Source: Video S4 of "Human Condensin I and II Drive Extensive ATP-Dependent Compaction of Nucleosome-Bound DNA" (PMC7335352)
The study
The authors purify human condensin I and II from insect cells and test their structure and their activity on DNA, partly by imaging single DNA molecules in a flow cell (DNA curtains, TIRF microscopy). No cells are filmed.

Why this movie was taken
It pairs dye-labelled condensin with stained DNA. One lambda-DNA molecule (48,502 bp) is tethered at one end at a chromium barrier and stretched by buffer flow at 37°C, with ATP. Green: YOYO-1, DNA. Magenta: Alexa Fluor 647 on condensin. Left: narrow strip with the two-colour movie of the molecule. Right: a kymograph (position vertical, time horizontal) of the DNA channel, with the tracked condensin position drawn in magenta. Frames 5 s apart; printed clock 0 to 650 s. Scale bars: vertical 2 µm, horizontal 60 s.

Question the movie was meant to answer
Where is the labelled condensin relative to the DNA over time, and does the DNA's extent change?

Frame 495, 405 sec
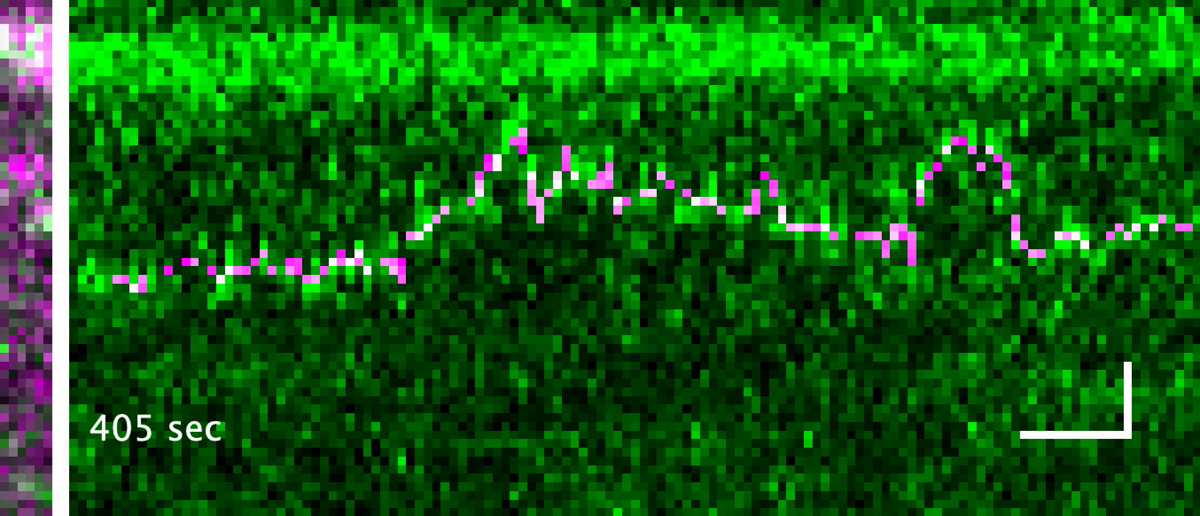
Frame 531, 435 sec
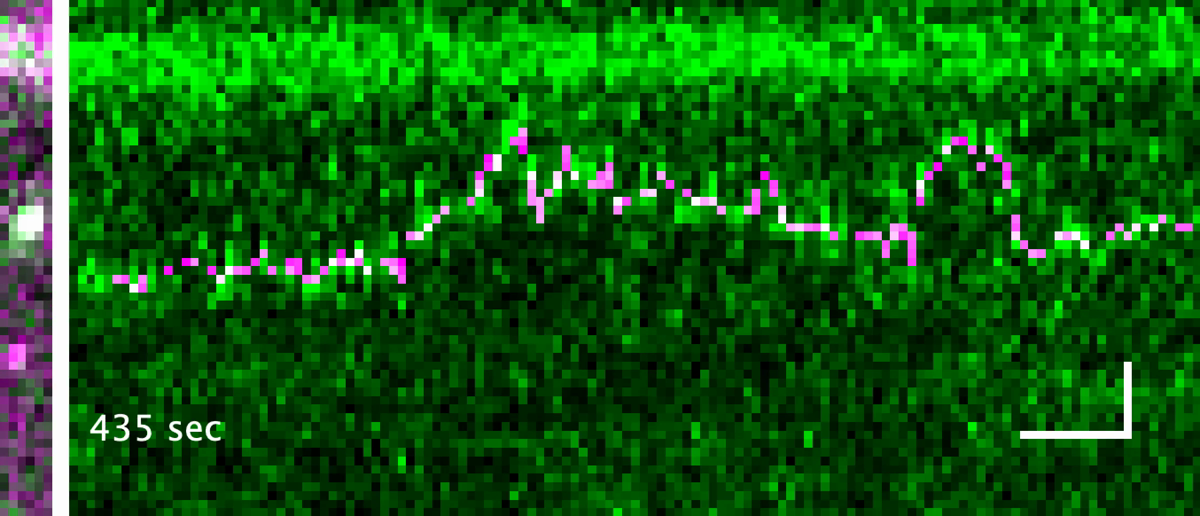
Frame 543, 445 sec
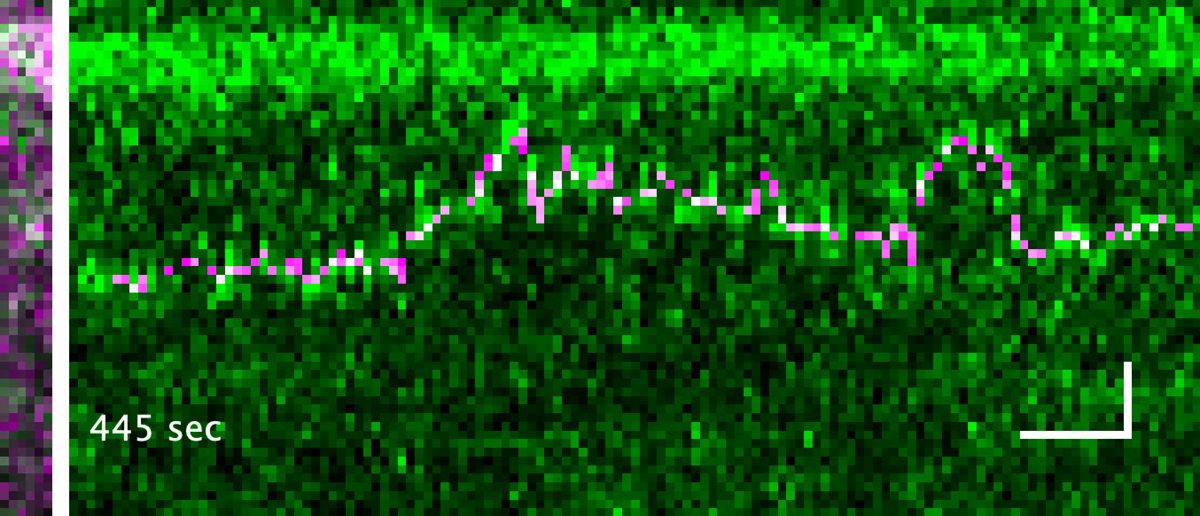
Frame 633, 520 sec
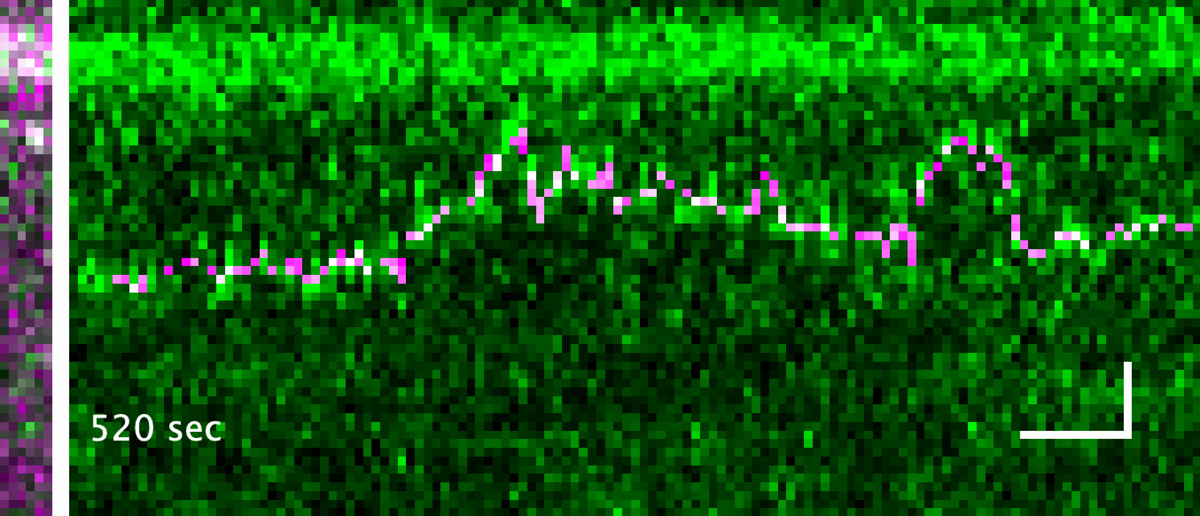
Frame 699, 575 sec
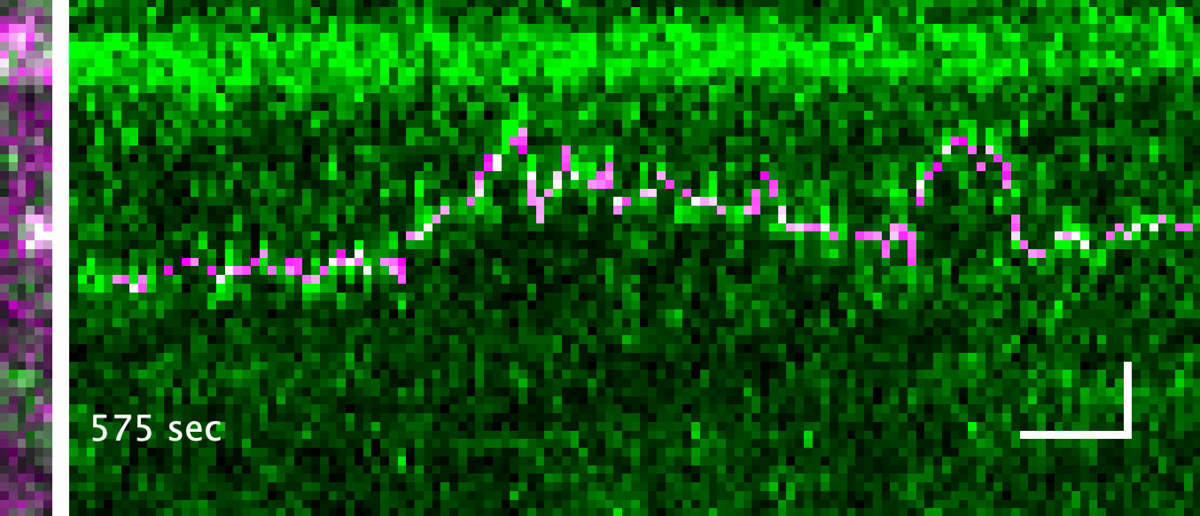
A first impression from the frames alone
After the second slip the cluster returns to its earlier plateau, not to its starting extension. Seen: the cluster starts almost 6 µm out, settles near 4.5-5 µm before the second run, and returns to about 4.6-5 µm after the second slip. Roughly 1 µm of shortening survives in both cases, more than the usual jitter. Inference: some gathered DNA may be kept by a second, more secure contact (in other work yeast condensin has a kleisin safety belt that anchors DNA), or by a DNA crossing or knot, while a dynamic loop slips separately. Surface sticking at one point is a simpler alternative.

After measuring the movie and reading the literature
Slipping condensin cluster stops before its starting point
In this one molecule, the condensin-DNA cluster slid back twice and settled a little under or about 1 µm short of where it began, but the levels were not steady, some DNA briefly reached the original end zone, and the source paper already plots this trace.

Tests that would decide what holds the DNA (flow reversal, salt, anchor mutants, many molecules) cannot be run on these files. What follows concerns one molecule and two slips.

Condensin pulls DNA into loops, and on DNA tethered at one end this draws a bright cluster towards the tether. When the loop slips, does everything come out?

The cluster does stop short of its start. The track sits at row 30.5-31 before the first run, 26.5 before the second, and 28 then 26 after the second slip. The barrier drifts the same way, by about one row in the strip and up to 2.4 rows by one kymograph measure. The remaining displacement is 0.8-1.1 µm with the strip correction and about 0.7 µm late in the movie with the largest.

Two parts of the description fail. First, these are not steady plateaus. The cluster slides outward before the second run, briefly lands about one row from its start, and then moves inward. The match of levels depends on the windows, and the first slip does not return to its own earlier level. Second, the cluster is not always the DNA end. Signal in the original end zone vanishes at 200-450 s, returns at 450-487 s, and is weaker during the second run and just after the slip; the strip shows this less strongly than the kymograph. A free tail or a flow-stretched loop, which the paper describes, would both do this. So the displacement cannot be read as 1 µm of stored DNA. Cluster brightness gives no support for stored DNA either.

The simplest account is incomplete reversal with condensin still bound, then renewed compaction. The paper scores reversal and stalling as the commonest ends of condensin II events on naked DNA and gives a binding half-life of 280 s. Surface contact is less likely because the cluster moves through both levels. A safety belt, a knot or a second condensin is untested.

The paper prints this trace in Figure 4B. It describes gradual reversals but, in the passages read, not where they stop, and calls compaction completely reversible. Video S3 shows a closer return: DNA edge at 152-155 pixels before the hump and 149 after, against 190 at the start. Figures S2H and S3B row 1 show one each, by eye. But about 5 of 9 partial slips seen do not return to their earlier level, and other releases are nearly full. A remembered stopping level is a weak lead, not a finding.

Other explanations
(a) Two units, one stable and one slipping loop (12%). For: return to an earlier level in a few records; two-step bleaching in 8 of 29 condensin I events. Against: no visible second spot; levels drift; slip 1 does not return to its earlier level; condensin II copy number not measured.
(b) Second secure contact such as a safety belt, or a DNA knot (5%). For: the yeast belt exists. Against: nothing here tests it; that paper says DNA might slide through the groove.
(c) Surface sticking (8%). For: mutant condensin II sticks DNA to the surface. Against: the cluster moves through both levels. Flow was not reversed, so not excluded.
(d) Drift, dye loss, flow change or DNA breakage (5% as main cause). For: drift removes about a fifth to a quarter of the raw gap by strip measures, and more by kymograph measures. Against: 0.7-1.1 µm remains; DNA signal returns to the end zone at 450-487 s, against earlier loss of the distal DNA. Breakage after 575 s, when the tail fades, is not excluded.

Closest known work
Nearest: PMC7335352 (opened), the source; same trace in Figure 4B, reversals counted, return level not measured. Left as new: only the measured return level in one molecule. PMC5709735 (opened, passages): yeast condensin, decompaction imposed by force or salt, condensin stays bound and re-compacts; it cites spontaneous reversals for Xenopus condensin I (Strick 2004, not opened). Same: decompaction with retained protein. Differs: imposed and full. PMC5651216 (opened, passages): yeast safety-belt structure, no slip levels. PMC7609036 (opened, passages): review of loop models and anchoring. PMC6881171 (abstract only): permanent and reversible cohesin bridges.

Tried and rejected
A one-step edge fit locked onto row 16 in several windows and was not used. Strip condensin peak at 0-60 s was unreliable. A lateral profile showed a sideways shift of about 1-2 pixels but cannot separate sticking from drift. Cluster brightness fell rather than rose, 53±8 at start, 38±8 before run 2, 42±8 after slip 2; it gives no support for extra DNA in the cluster, but dye fading confounds it. Some Video S8 and S3 edge values were contaminated by scale bar, clock or noise. A search for the hold-and-feed condensin paper did not find it. My first hand-in misassigned the Video S3 window (152 px is before the hump; after it is 149) and understated kymograph drift; both are corrected.

